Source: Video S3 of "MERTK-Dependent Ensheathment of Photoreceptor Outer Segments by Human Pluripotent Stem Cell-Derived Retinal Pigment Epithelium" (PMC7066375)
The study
The authors grow human retinal pigment epithelium (RPE) from pluripotent stem cells, add photoreceptor outer segments (POS) isolated from pig eyes, and test how the receptor MERTK and its ligands affect the way RPE cells handle them.

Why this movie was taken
It follows whole, unfragmented POS on EX2-RPE, made from H9 human embryonic stem cells with MERTK knocked out by CRISPR/Cas9; a companion movie shows wild-type RPE. Cells in 96-well plates were primed with 30% serum; imaging began 25 min after POS were added, without washing, on an inverted confocal microscope from the basal side. Green: AF488-labelled POS. Red: probably SiR-actin (actin) or LysoTracker (lysosomes); which one is not stated for this file. Blue: not stated. The frames show a 3D view of the cell layer, seen from different angles, with a printed clock from 0 to 210 minutes. No scale bar is visible in the frames supplied.

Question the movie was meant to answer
Where are the POS relative to the RPE cells over time, and does their size or position change?

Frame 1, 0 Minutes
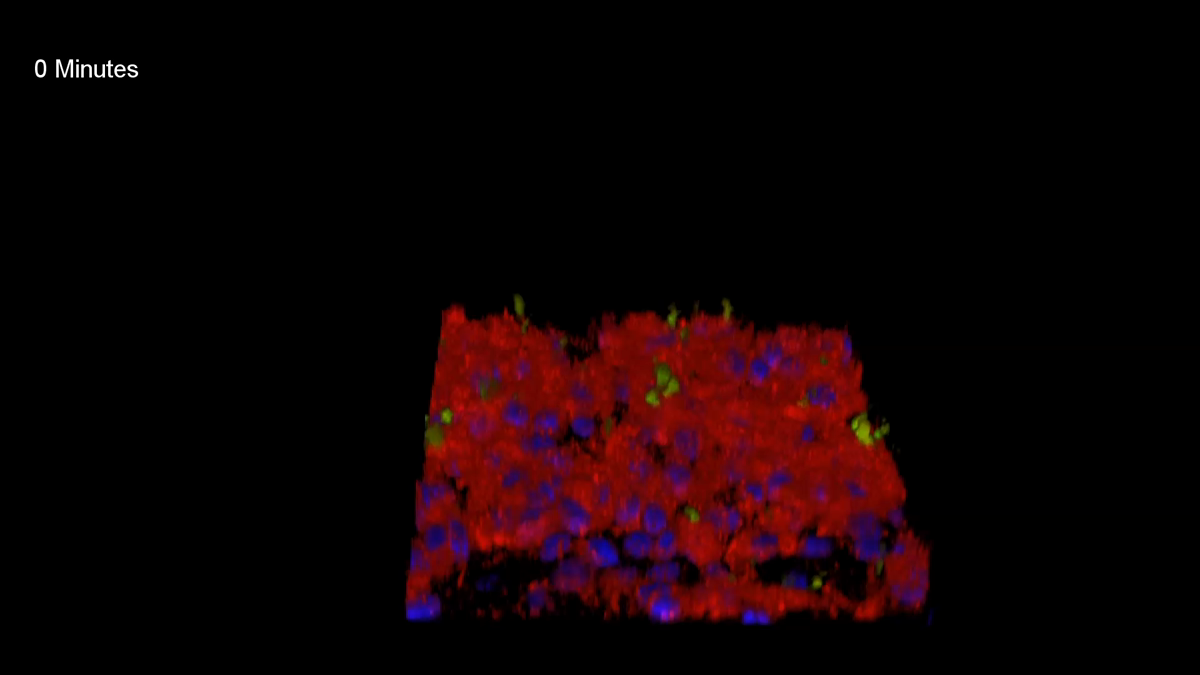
This culture models the partnership between retinal pigment epithelium (RPE) and photoreceptors. In the eye, photoreceptors shed outer-segment tips daily and the RPE clears them. From other work, αvβ5 integrin, helped by MFG-E8, tethers POS at the apical membrane. Gas6 or Protein S then bridges exposed phosphatidylserine on the POS to MERTK, whose kinase signalling drives actin-based engulfment before lysosomes digest the cargo. MERTK-deficient RPE, as in RCS rats, binds POS but largely fails to ingest them. Here serum probably supplies ligand such as Protein S, so the experiment asks what the cells do with whole POS when the receptor itself is missing, assuming this is indeed the knockout line.

At clock 0, already 25 minutes after feeding, POS have settled on the epithelium and probably attached. AF488-labelled POS form scattered clumps of rounded pieces, and several stand proud of the layer in profile, which fits surface binding without engulfment. A few fainter ones seem partly masked by cell signal, but this tilted rendering cannot show whether they are inside. The RPE is a mostly continuous sheet with some dark gaps, perhaps thin or unstained areas; the rounded bodies within it are probably nuclei. The cell signal, actin or lysosomes, shows no clear cups around POS.

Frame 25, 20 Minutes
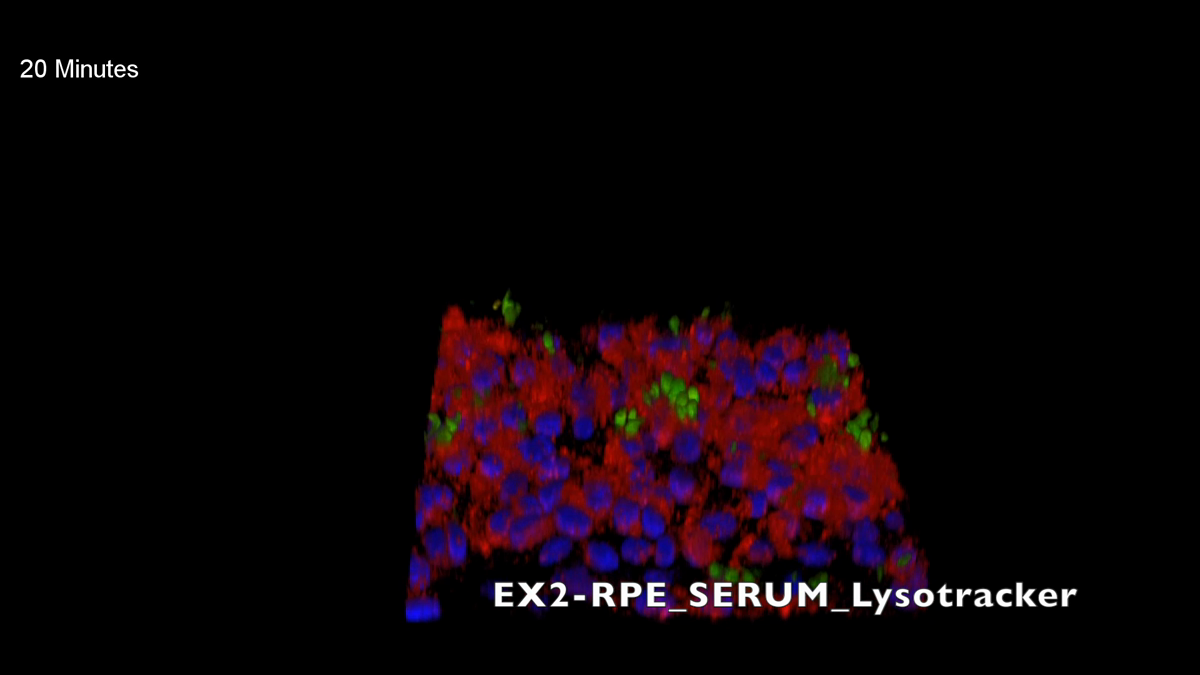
The MERTK-deficient RPE keeps collecting POS at its surface, with no sign yet of breaking them down. The on-screen label now supports the knockout line and identifies the cell signal as LysoTracker, so actin cups could not have been seen at clock 0. The central clump grows from a few pieces to about a dozen by 20 minutes, with a smaller cluster beside it and a new group at the near edge by about 10 minutes. Unwashed POS are probably still settling and sticking to bound ones or to adhesive patches, since tethering does not need MERTK. Pieces rearrange between time points, suggesting loose attachment, but stay rounded and of similar size. A dim mass about as wide as a nucleus also appears over lateral cells at about 10 minutes and stays; it is probably a loose POS aggregate or labelled debris that has just landed.

LysoTracker signal falls by about a third, exposing nuclei and gaps. Wild-type RPE in the companion movie also loses LysoTracker signal in its first half hour, so the fade probably reflects dye or imaging more than the missing receptor; cell loss is unlikely because the nuclei remain. The fading may also unmask some POS, so part of their increase could be apparent. Internalization remains unresolved from this angle.

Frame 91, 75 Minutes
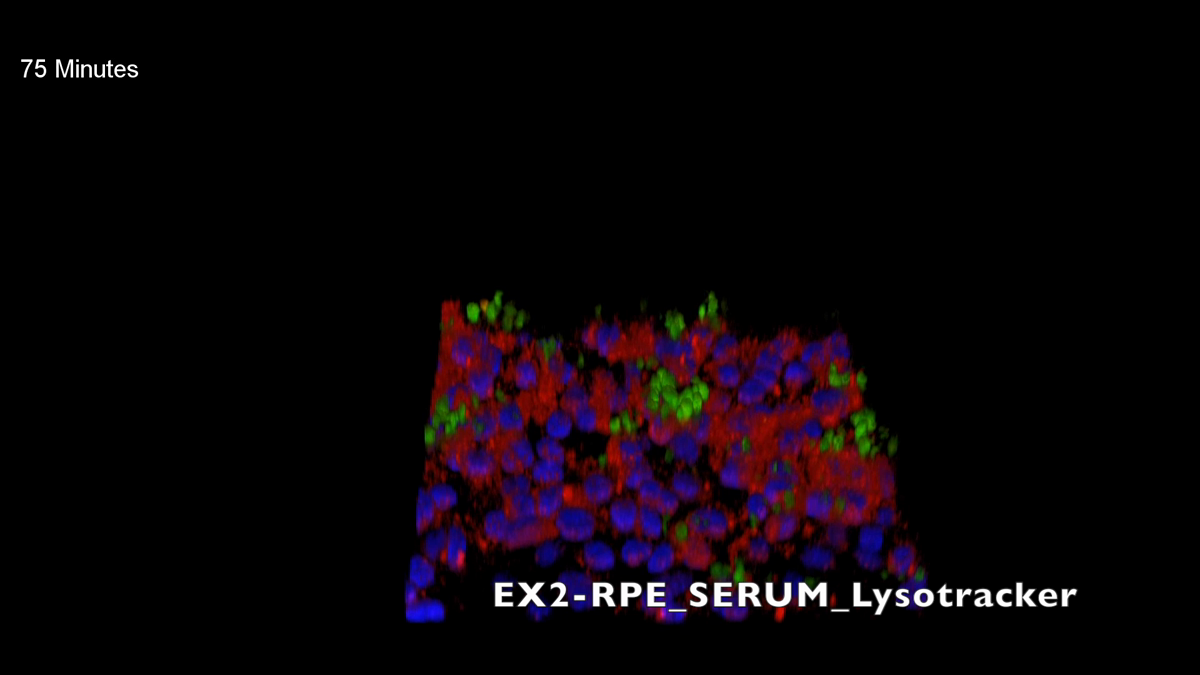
The MERTK-deficient RPE continues to accumulate POS without visibly clearing them, which fits binding that outpaces uptake. The central clump persists through 75 minutes and becomes larger and more tightly packed. POS also build up at the sheet's far and lateral edges, where many project above the cells. Continued settling from the unwashed medium, together with POS sticking to one another, probably feeds these clumps, while MERTK-independent tethers hold them.

The dim mass over the lateral cells is gone by 30 minutes, and several separate rounded pieces lie in its place. A loose aggregate that came apart, or one that drifted off as single POS landed, explains this better than RPE-driven fragmentation, because the new pieces match POS elsewhere in size.

From about 30 minutes, small, faint POS also become more noticeable between and over cells away from the clumps. They could be newly landed single pieces, fragments, or a little MERTK-independent uptake. The large pieces keep their rounded form, so wholesale digestion is not evident.

LysoTracker partly recovers around 55 minutes, then becomes patchier, so focus or acquisition probably contributes. It does not gather on POS: by 75 minutes only about 5% of the POS area carries strong LysoTracker signal, against about 40% in the wild-type companion by the same measure, although display settings may differ.

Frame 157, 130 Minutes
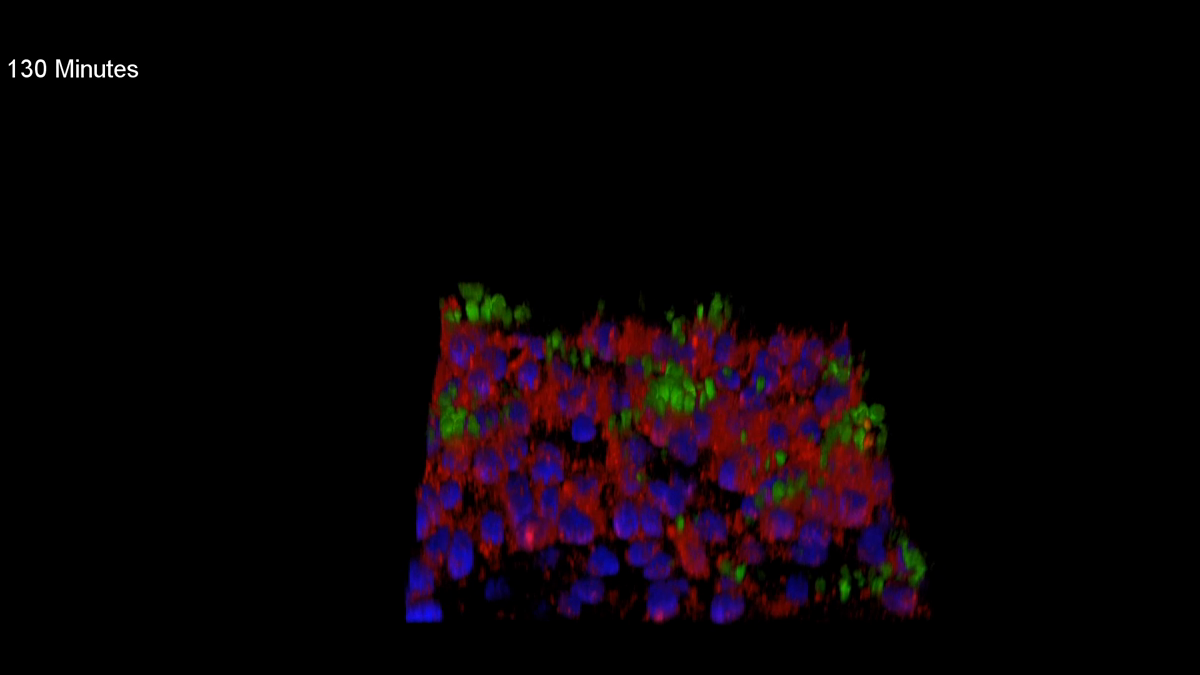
The MERTK-deficient RPE keeps adding POS at new sites while its established clumps hold, with little sign of ingestion. The main gain is a group at the near lateral corner: almost absent at 75 minutes, it appears by about 80 and spreads along the near edge by 130. The caption hides part of this edge, but the uncovered part fills from almost nothing, so most of it is new arrival. Visible POS area rises by about a quarter overall.

The central clump stays over the same group of nuclei from 75 to 130 minutes; its open middle fills in by about 90 minutes, but its overall extent changes little. The far-edge clump still stands above the cells, while the lateral clumps become denser. This anchoring suggests firmer attachment than the loose binding proposed earlier, probably through integrin tethers plus POS-to-POS adhesion, with later arrivals landing mainly elsewhere.

Small POS become more noticeable among the far cells and in a patch toward one side. Pieces in the clumps look less separate, but crowding and depth blur could explain this without fusion or digestion.

LysoTracker remains patchy and does not concentrate around the central clump. A few mixed-signal spots in a lateral clump could be overlap in depth or rare acidified cargo.

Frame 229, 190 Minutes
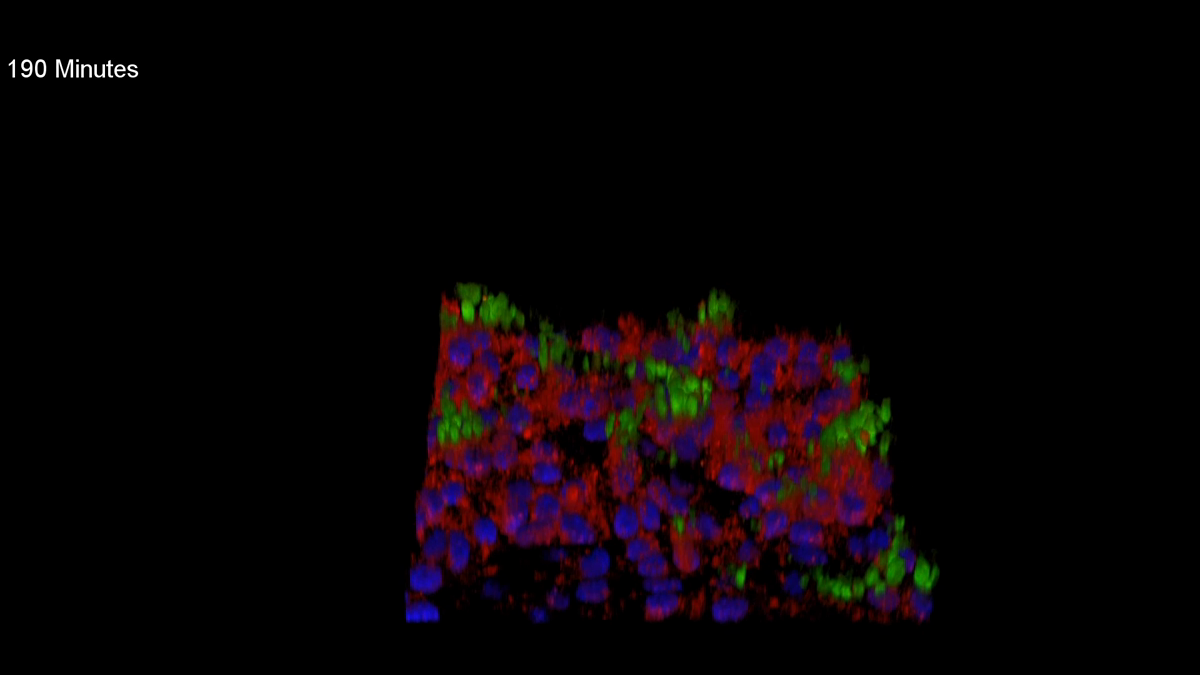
The MERTK-deficient RPE is still gaining POS more than three hours after feeding: visible POS area grows by about 40% from 130 to 190 minutes, while the central clump stays the same size. Smaller sites fill instead. A few pieces beside the central gap become a larger cluster from about 155 minutes, the near-edge group thickens from scattered dots into a dense band, more than doubling, and the lateral clump broadens. POS also extend from the central clump toward the far cells. Late settling and POS-to-POS adhesion probably dominate, though bound POS may also be gathered by slow movement of the apical surface.

The large pieces neither shrink nor disappear, and the far-edge clumps still stand above the cells, consistent with stalled engulfment after binding. LysoTracker forms no rim around the clumps, and rare mixed-signal spots remain inconclusive.

The dark gap below the central clump, already long at the start of this interval, stays open without a lasting increase; its extent varies as LysoTracker brightens and dims. Thin cells or weak lysosomal signal could explain it; nuclei persist around it, so widespread cell loss is unlikely.

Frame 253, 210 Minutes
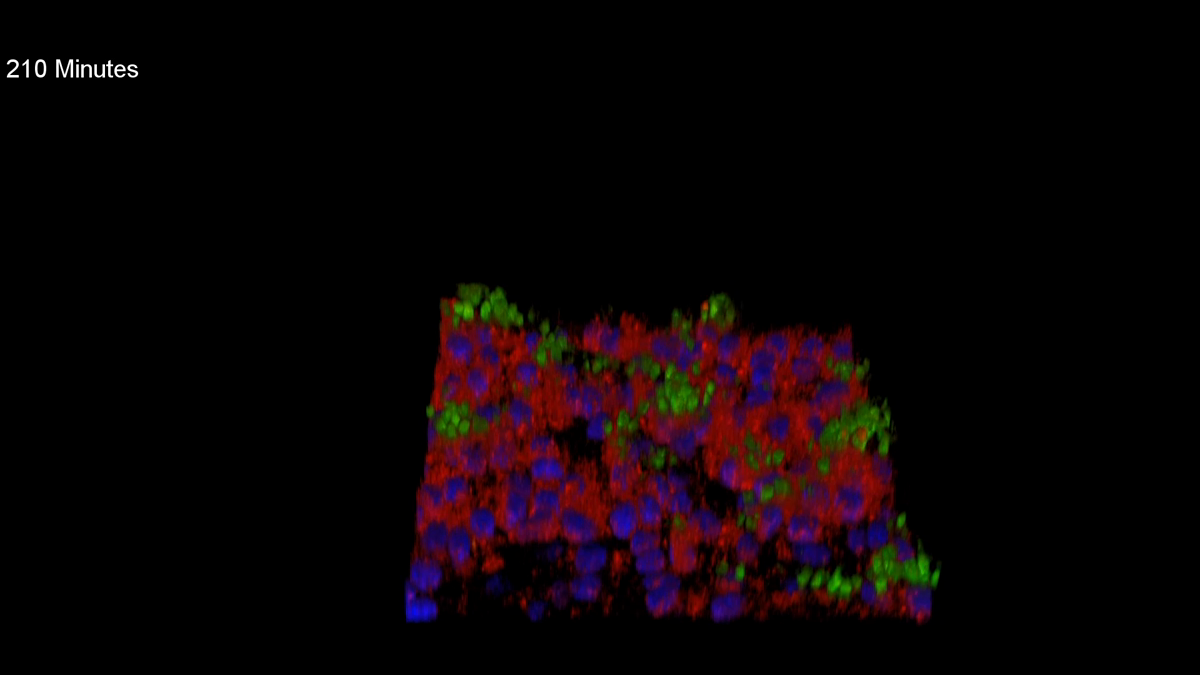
The MERTK-deficient RPE ends the recording still carrying its POS at 210 minutes, and the main clumps are neither cleared nor moved. The central, lateral and far-edge clumps keep their places relative to nearby nuclei, and the far-edge ones still project above the cells. This favours stable tethering with little engulfment, although the view cannot exclude some uptake.

Individual POS look rounder and more distinct, and slightly dimmer in places. Most clumps change together, so sharper focus or less depth blur is likelier than digestion. The cluster beside the central gap loosens, while small POS stand out more among cells just below it and toward one side, probably through local rearrangement or unmasking.

LysoTracker becomes more continuous across the sheet without gathering around the clumps, arguing against lasting loss of acidity or simple bleaching. The central gap narrows as this signal returns, but its core stays dark, so thin or separated cells are probably part of the cause. Mixed-signal spots in a far-edge clump and in the lateral clump remain ambiguous.

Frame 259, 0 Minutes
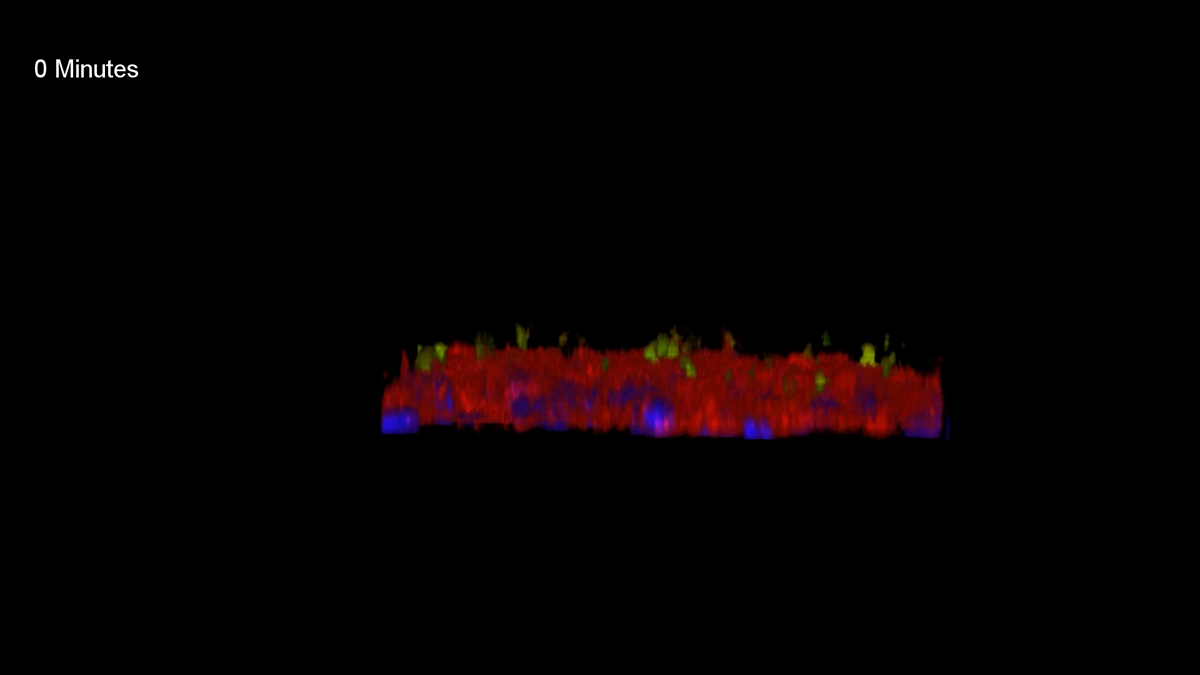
The MERTK-deficient RPE holds its POS at the apical surface from the start, which this side-on replay of clock 0 shows better than the tilted view. The drop in POS since 210 minutes is therefore a return to the start, not clearance. Nuclei lie low in the layer, LysoTracker fills the cytoplasm up to the apical edge, and most POS sit on that edge or project above it. This supports tethering without engulfment 25 minutes after feeding.

A few POS dip below the edge, and one toward the lateral end lies clearly lower. It lines up with a POS at the near edge of the sheet in the tilted view of clock 0, and the cells at the near corners also end lower than those behind. The low POS is therefore probably lying on the near edge, in front of the layer, rather than inside a cell; thin cells there or a slightly downward view would both lower it. The others could be nestled among microvilli or internalized early.

Almost all POS show mixed signal here, even those standing free above the cells, so the mixed-signal spots noted earlier are weaker evidence of acidified cargo: channel overlap or dye sticking to POS could produce them without a phagolysosome.

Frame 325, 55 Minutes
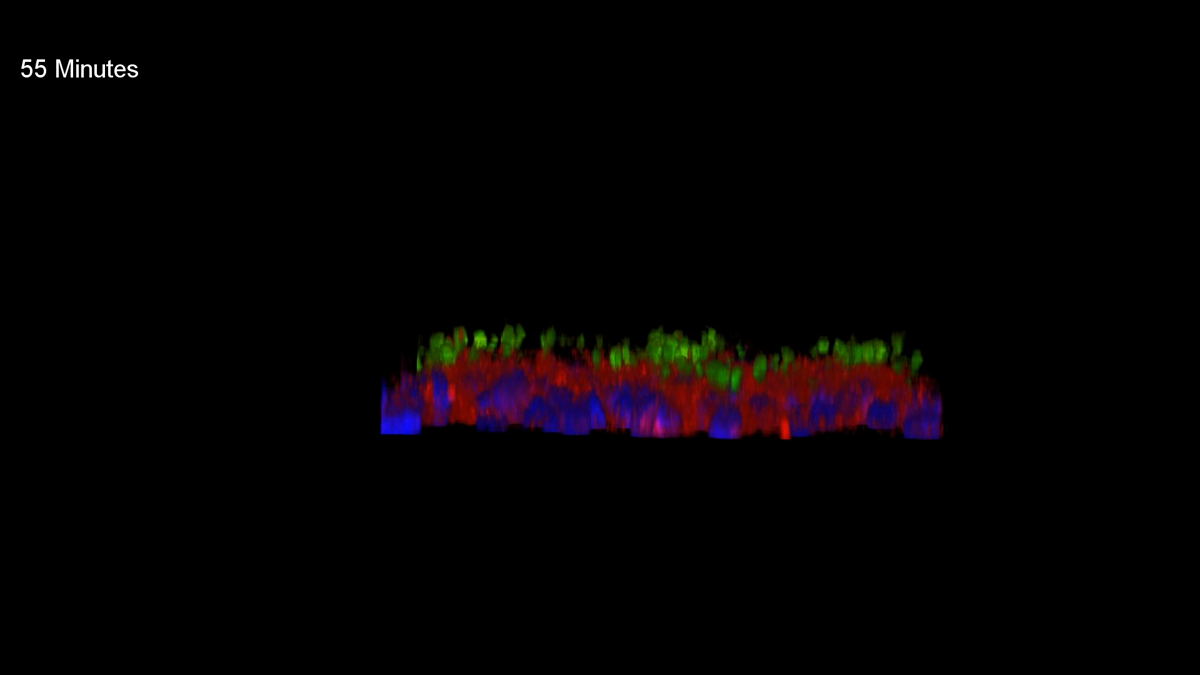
The MERTK-deficient RPE gathers POS on its apical side over these 55 minutes without drawing them down toward the nuclei. The first scattered pieces become an almost continuous, uneven layer. The central clump widens by 10 minutes and later stacks higher, so arrivals probably stick to bound POS as well as to the cells. The pieces stay large and rounded, as expected if tethering continues while engulfment stalls.

The dim mass seen earlier over lateral cells stands above the apical edge from 10 to 20 minutes and gives way to separate tall pieces at 25. Because this happens above the cells, it is probably a loose aggregate dispersing, or leaving as single POS land, rather than fragmentation during uptake.

One group beside the central clump lies lower. It appears by 5 to 10 minutes, persists and does not sink. The near-edge group in the tilted view appears at the same time and at the matching place along the sheet, so these POS probably rest on the near edge in front of the layer, not inside cells.

The LysoTracker edge recedes slightly as its signal thins, which exaggerates how far POS project and unmasks nuclei. Mixed signal on POS fades from nearly all of them to almost none, the opposite of what growing cargo acidification would give, further weakening the phagolysosome reading.

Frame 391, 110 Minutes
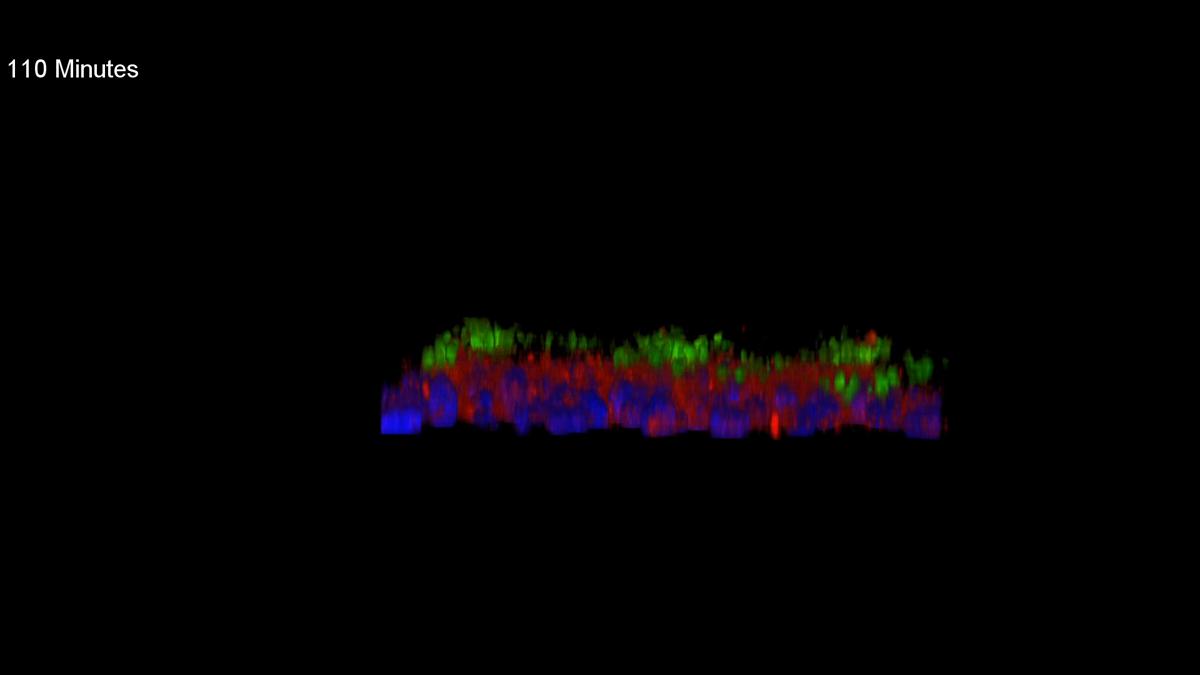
The MERTK-deficient RPE still carries most POS on its apical side, and the new low-lying POS are best placed at the sheet's near edge. POS appear at the lateral end by about 80 minutes. From about 85 minutes a few others lie below the neighbouring lateral clump, and by 110 minutes they form a distinct group near the level of the upper nuclei. No piece is seen travelling down from the clump above. Instead, the group appears and grows together with the near-edge corner group in the tilted view, so it probably landed on cells in front of the clump rather than being engulfed beneath it. Limited MERTK-independent uptake remains possible but needs no place in this explanation.

The low group beside the central clump becomes less prominent, and its near-edge counterpart thins in the tilted view too. Some of those POS have probably detached or moved, which fits loose attachment at that spot.

At the opposite end, scattered POS condense into a tall mound by 80 minutes that then holds, probably through POS-to-POS adhesion. The central clump changes little.

LysoTracker-positive spots also sit among POS well above the cells, fitting stuck dye, debris or apical processes better than phagolysosomes.

